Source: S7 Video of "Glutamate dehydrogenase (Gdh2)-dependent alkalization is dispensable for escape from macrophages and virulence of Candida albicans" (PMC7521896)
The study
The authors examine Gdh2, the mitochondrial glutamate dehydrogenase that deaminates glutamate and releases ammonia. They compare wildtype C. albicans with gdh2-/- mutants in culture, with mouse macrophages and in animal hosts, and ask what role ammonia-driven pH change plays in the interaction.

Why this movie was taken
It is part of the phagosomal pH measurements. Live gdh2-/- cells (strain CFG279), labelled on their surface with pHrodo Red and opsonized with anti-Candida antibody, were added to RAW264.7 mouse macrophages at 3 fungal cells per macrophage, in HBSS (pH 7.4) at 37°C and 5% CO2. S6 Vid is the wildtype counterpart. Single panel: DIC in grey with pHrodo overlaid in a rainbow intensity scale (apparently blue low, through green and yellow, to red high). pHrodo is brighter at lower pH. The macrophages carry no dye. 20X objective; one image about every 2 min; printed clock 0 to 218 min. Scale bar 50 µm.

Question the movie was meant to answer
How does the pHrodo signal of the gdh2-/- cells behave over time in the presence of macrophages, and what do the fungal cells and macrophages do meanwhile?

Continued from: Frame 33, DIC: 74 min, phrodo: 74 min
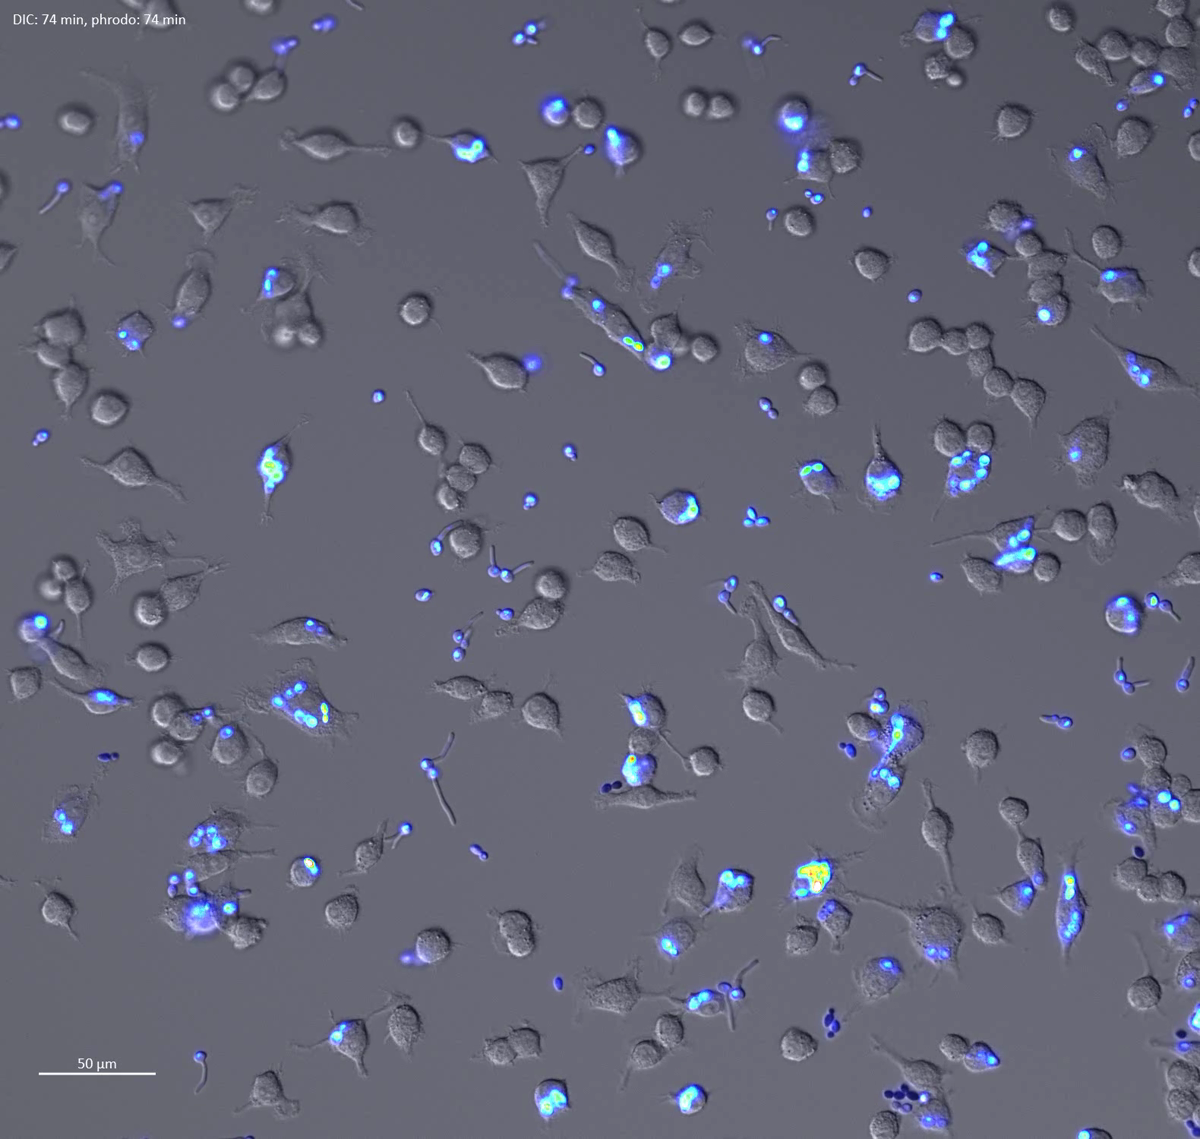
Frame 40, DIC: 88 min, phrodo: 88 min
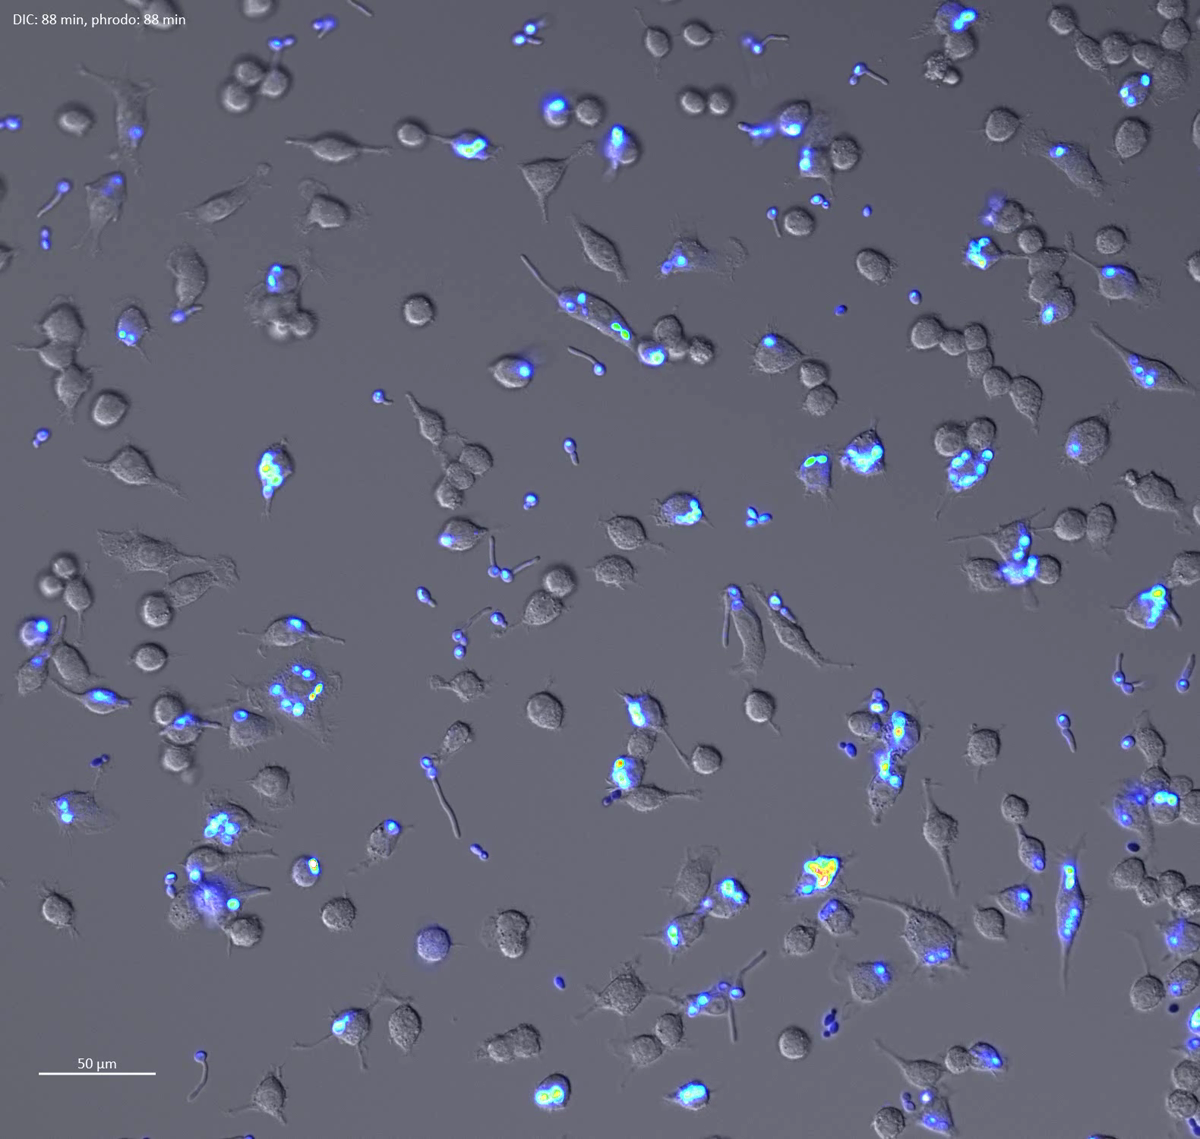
The macrophages are turning contacts into uptake, including of germinated *gdh2-/-* cells. A budding pair drifts between two loaded macrophages right of centre. One touches it at about 82-84 min, draws in its long extension and has taken the pair into its outline by 88 min, when its signal is broader and brighter. Near the right edge, a rounded macrophage spreads over neighbouring free fungi, one with a germ tube. One of these already carried a bright spot, probably from uneven labelling, but the spot intensifies inside the cell as acidification would predict.

Long targets are only partly taken. The elongated macrophage above centre has the mother cells of its germinated pair within its outline by 84-88 min, yet their second filament, nearly 30 µm long, sticks out straight ahead of it. A spindle-shaped macrophage right of centre grasps a filamented pair at about 82-86 min, with one hypha left along its flank. The isolated filament has been found too: a macrophage leaves its neighbours and covers its shorter arm, while the longer arm keeps growing. Engulfment must follow the whole filament, so length probably slows or blocks closure.

The heavily loaded cell stays bright, and the cluster right of centre again shows strong signal, which weakens the case that its earlier dimming was neutralization. No macrophage is clearly pierced by a hypha.

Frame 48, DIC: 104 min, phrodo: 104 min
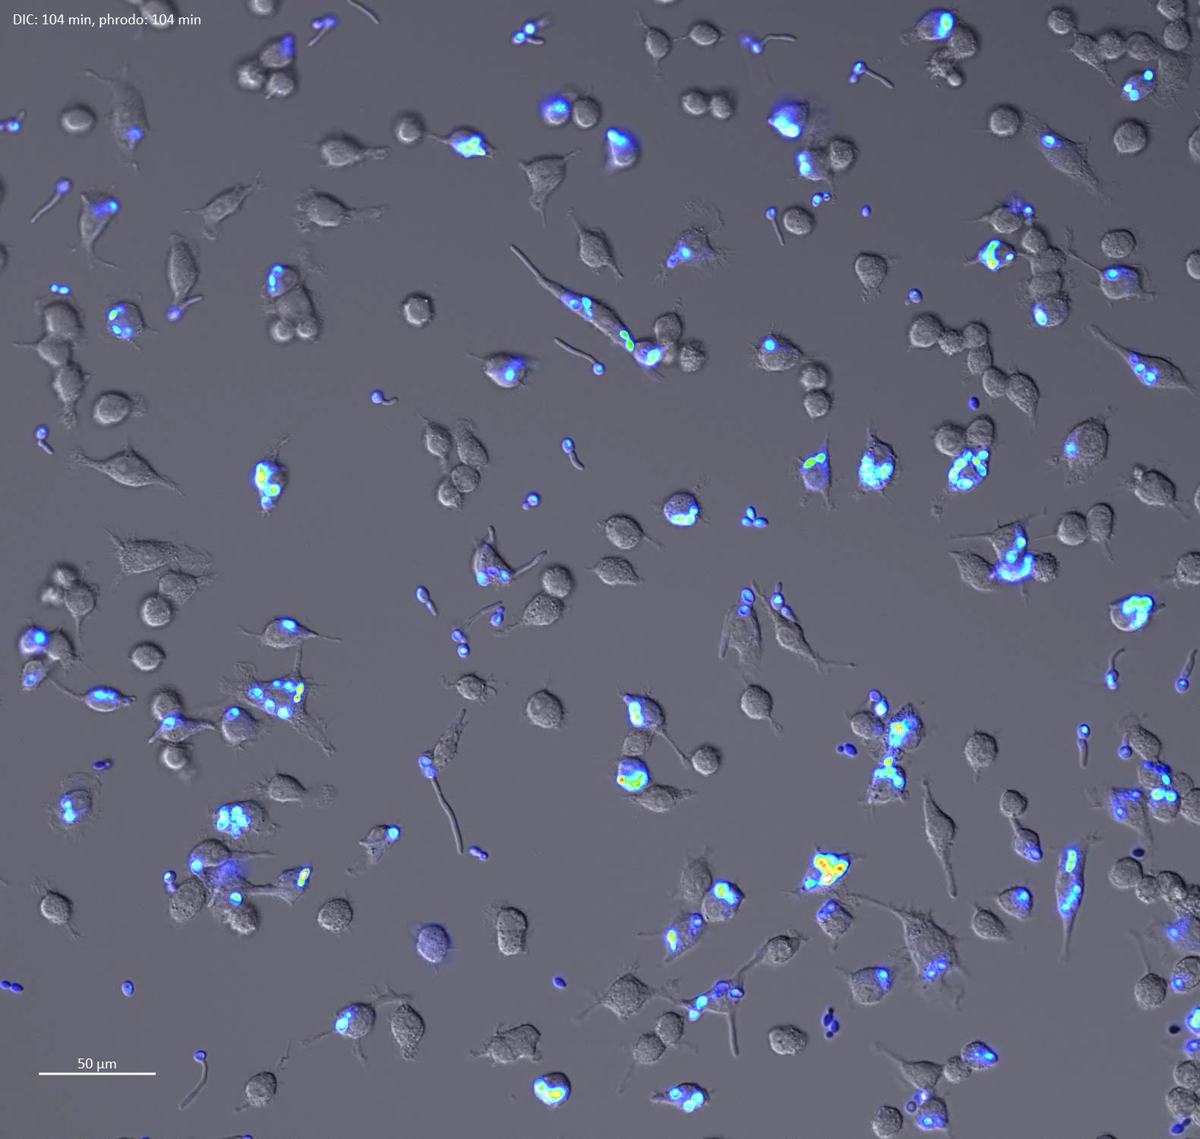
The macrophages are now mainly working on germinated *gdh2-/-* cells, and polarized growth makes those hard to enclose. One crawls onto the V-shaped pair left of centre by about 94-96 min and covers one arm and then the mother cells, but the covered arm's tip pokes out beyond it again by 104 min and the other arm stays exposed. In the clump toward the bottom with several filaments, a second macrophage stretches along the upper arm while the lower arm still protrudes.

The long isolated filament shows the limit best. Its macrophage elongates along the shorter arm but has not advanced over the free arm, now about 34 µm. The mother cells stay dim after more than 16 min of contact, perhaps because the phagocytic cup is still open to the buffer; unsealed phagosomes around long hyphae fail to concentrate an acidotropic dye in other macrophages (PMC5897098). New tube wall lacks dye, so pHrodo reports mainly on the mother cells.

Shorter targets disappear from view: near the top, germinated cells beside a macrophage merge into its bright, partly defocused mass, probably by uptake. Heavily loaded macrophages hold their signal, so there is still no sign of neutralization. Growth inside fully closed phagosomes remains unclear.

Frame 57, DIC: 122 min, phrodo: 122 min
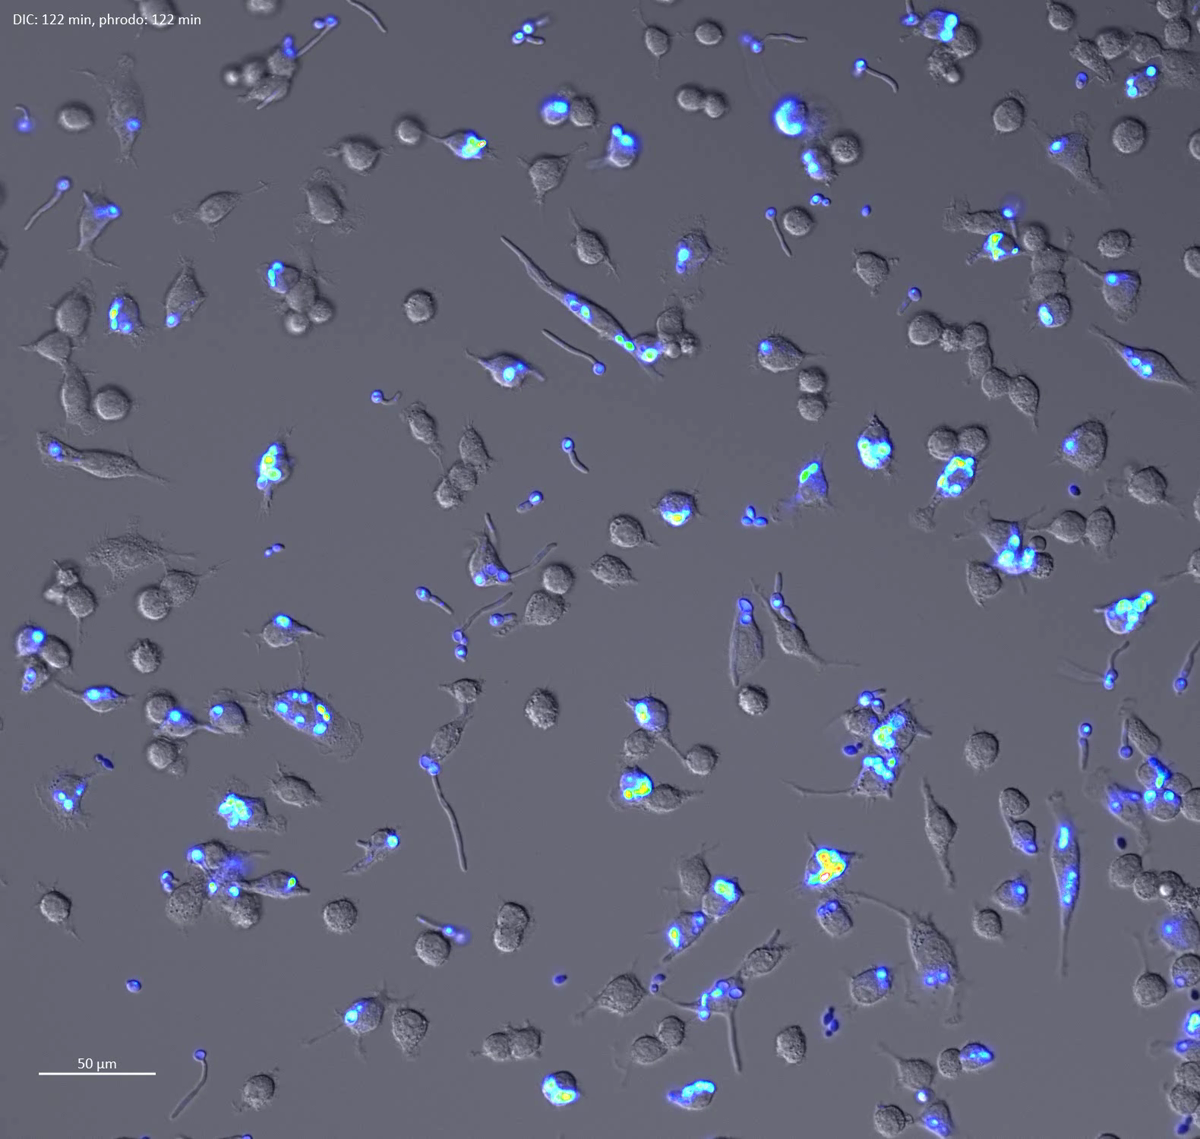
The free *gdh2-/-* filament keeps outgrowing its macrophage. Its exposed arm gains roughly 8 µm in 18 min, about 0.4 µm/min, while the macrophage does not advance along it and the mother cells stay dim. That pace suggests that a process of about 20 µm, shot out within minutes (about 110-114 min) by a macrophage in the bright cluster right of centre, is a macrophage protrusion and not an escaping hypha.

The elongated macrophage above centre responds differently to its protruding filament: its body spreads out along it as a tapering sheath, while the tip still moves ahead, from about 37 to 43 µm from the mother cells. The hypha and its macrophage are becoming one long tube.

Shorter targets are still reached. At far left a macrophage stretches to a germ-tube cell and draws it into its tip, still dim, and another takes a germinated cell into its lower end, where the signal sharpens. A diffuse glow over one undyed macrophage resolves into a germinated fungus beside it, supporting the out-of-focus reading.

Heavily loaded macrophages stay bright and intact; one at left spreads flat and its yeasts separate, yet its hottest pair keeps its signal.

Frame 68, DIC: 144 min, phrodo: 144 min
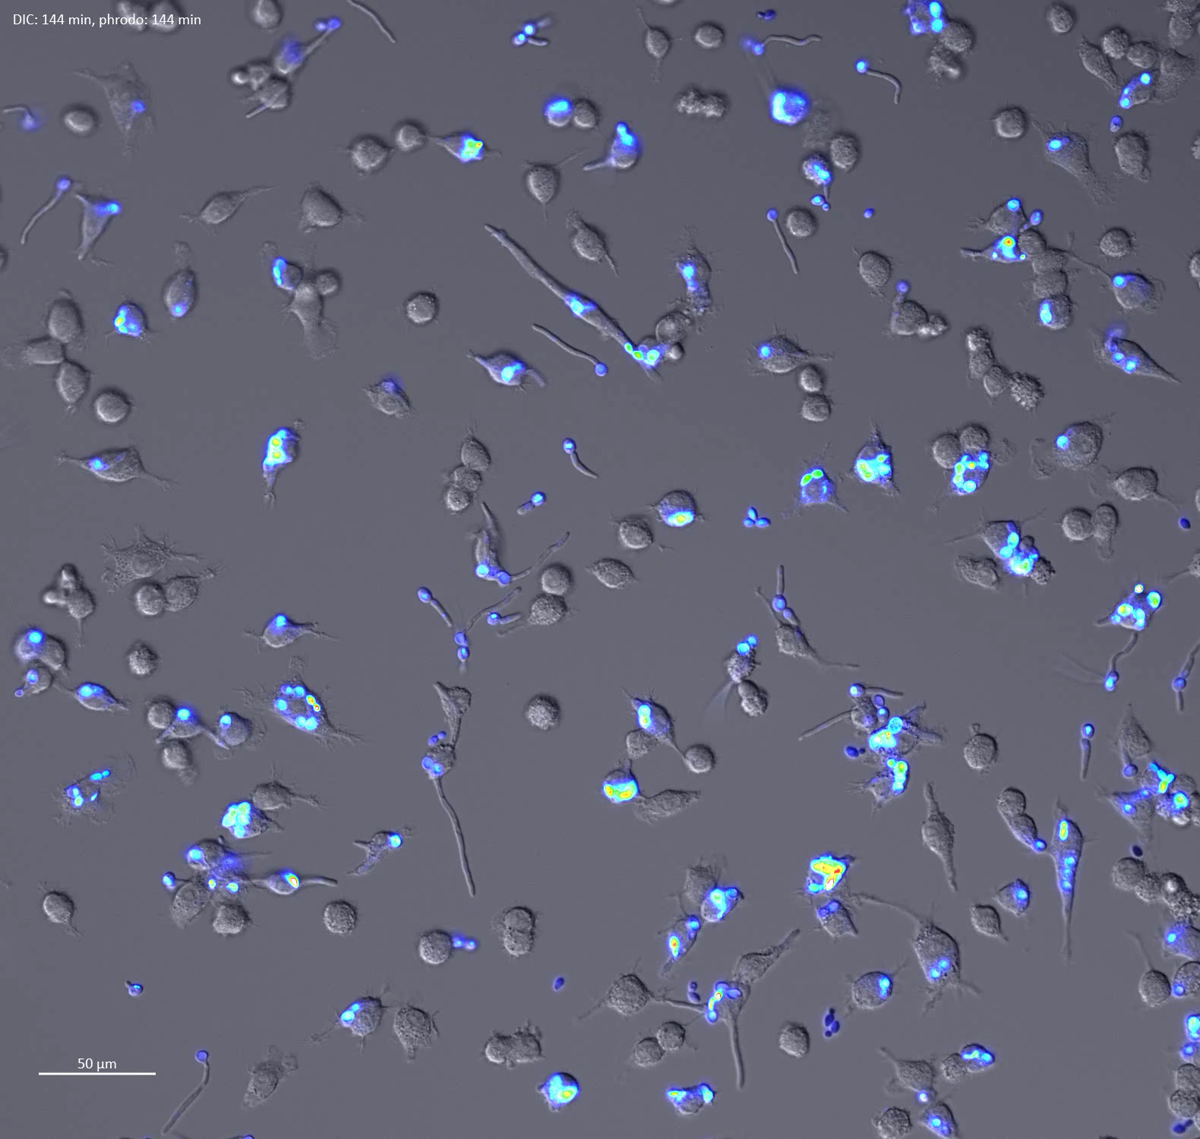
*gdh2-/-* hyphae are now coming out of macrophages that still hold acid-bright fungi. At left, a macrophage that had rounded tightly around one of the brightest yeasts puts out a smooth, rigid rod of about 14 µm in line with that yeast between about 126 and 130 min, almost certainly a hypha that had been growing inside. The yeast stays bright, so its phagosome had not lost its acidity. The tube-like macrophage above centre is stretched by the filament it captured, whose sheathed tip advances about 8 µm to roughly 51 µm.

A spindle-shaped macrophage holding a filamented pair collapses between 136 and 138 min into a small, granular body, and the hypha along its flank is left protruding. Injury by the hypha is likely but not shown. In the bright cluster, the long macrophage protrusion has retracted, while rigid filaments now project.

The cleanest acidification event is at far left: a macrophage spreads over a dark yeast pair at about 128-132 min, and its signal climbs steadily to a plateau by about 144 min. That pair was dark because it sat in neutral buffer, not because it lacked dye.

Another macrophage now covers the long filament's mother cells while the free arm keeps growing. Heavily loaded cells stay bright.

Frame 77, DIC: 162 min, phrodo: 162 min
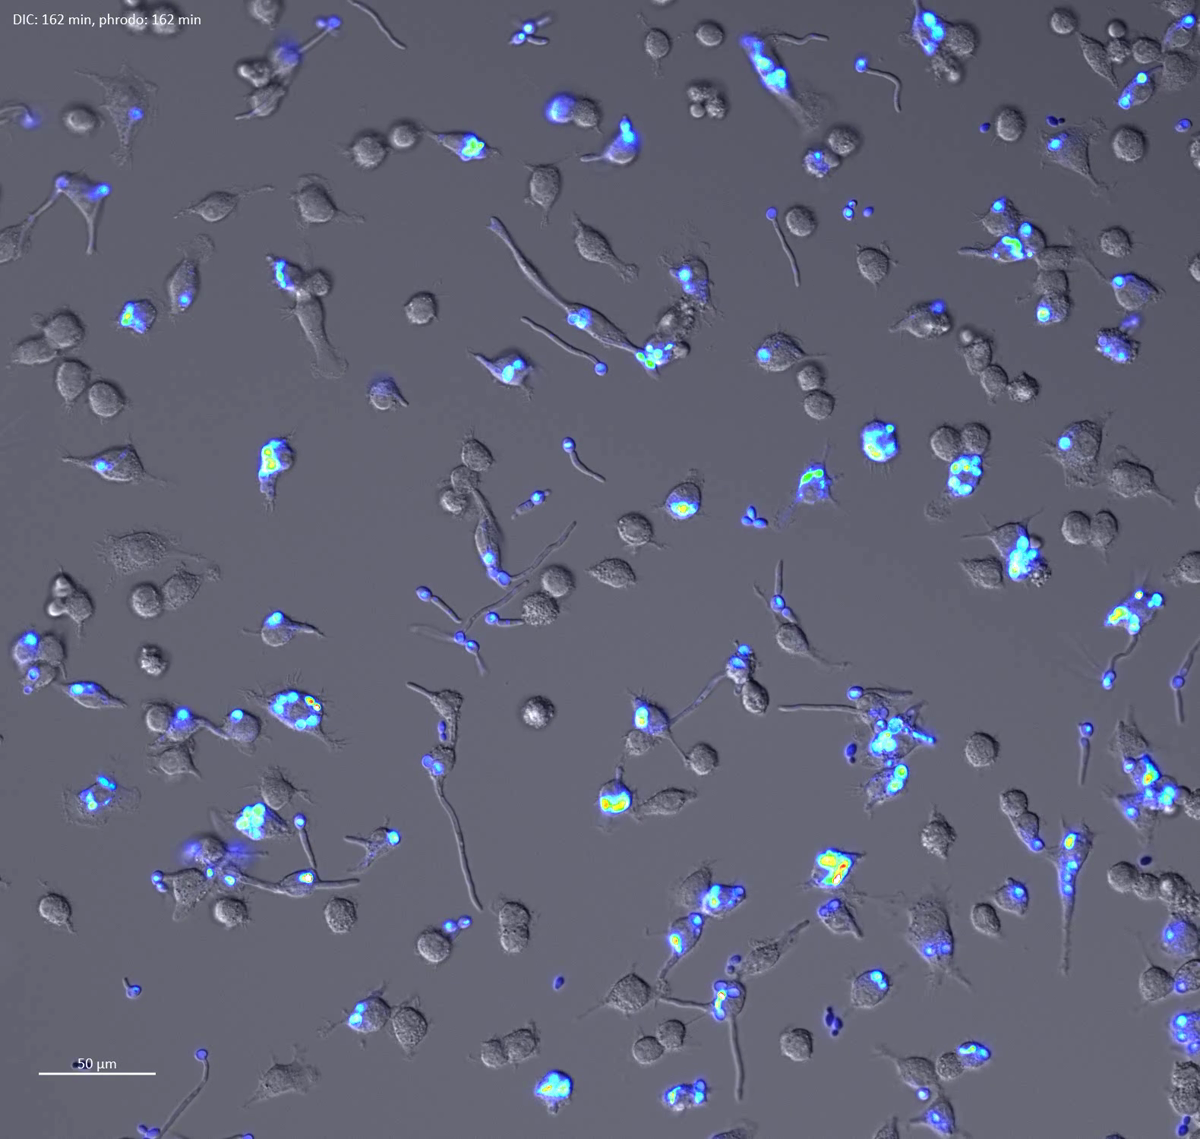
The *gdh2-/-* filaments keep elongating, including those tied to loaded macrophages. The long free arm gains about 6 µm, a filament projecting from the bright cluster swings and lengthens by roughly 8 µm, and the hypha leaving the bright-yeast macrophage at left reaches about 18 µm. In the tube-like macrophage the sheathed hypha advances another 5-6 µm, a little slower than the free filament.

On the other side of the cluster, a straight projection about 15 µm long lights up in beads along its length between about 154 and 158 min. New hyphal wall carries no dye, so this may be dye shed into an acidic compartment wrapped around a filament.

One loaded spindle-shaped macrophage at upper right shrinks into a rough, granular body between 148 and 150 min, and its pHrodo becomes patchier and dimmer. Injury or death with loss of acidity is possible, but no piercing hypha is visible. Undyed macrophages without apparent cargo also round up and roughen, so this is not always fungal damage.

Capture continues: a rounded, loaded macrophage near the top flattens and stretches to a germinated cell's mother end, and the newly swallowed yeast pair at far left stays bright. Most heavily loaded macrophages stay bright, with no general neutralization.

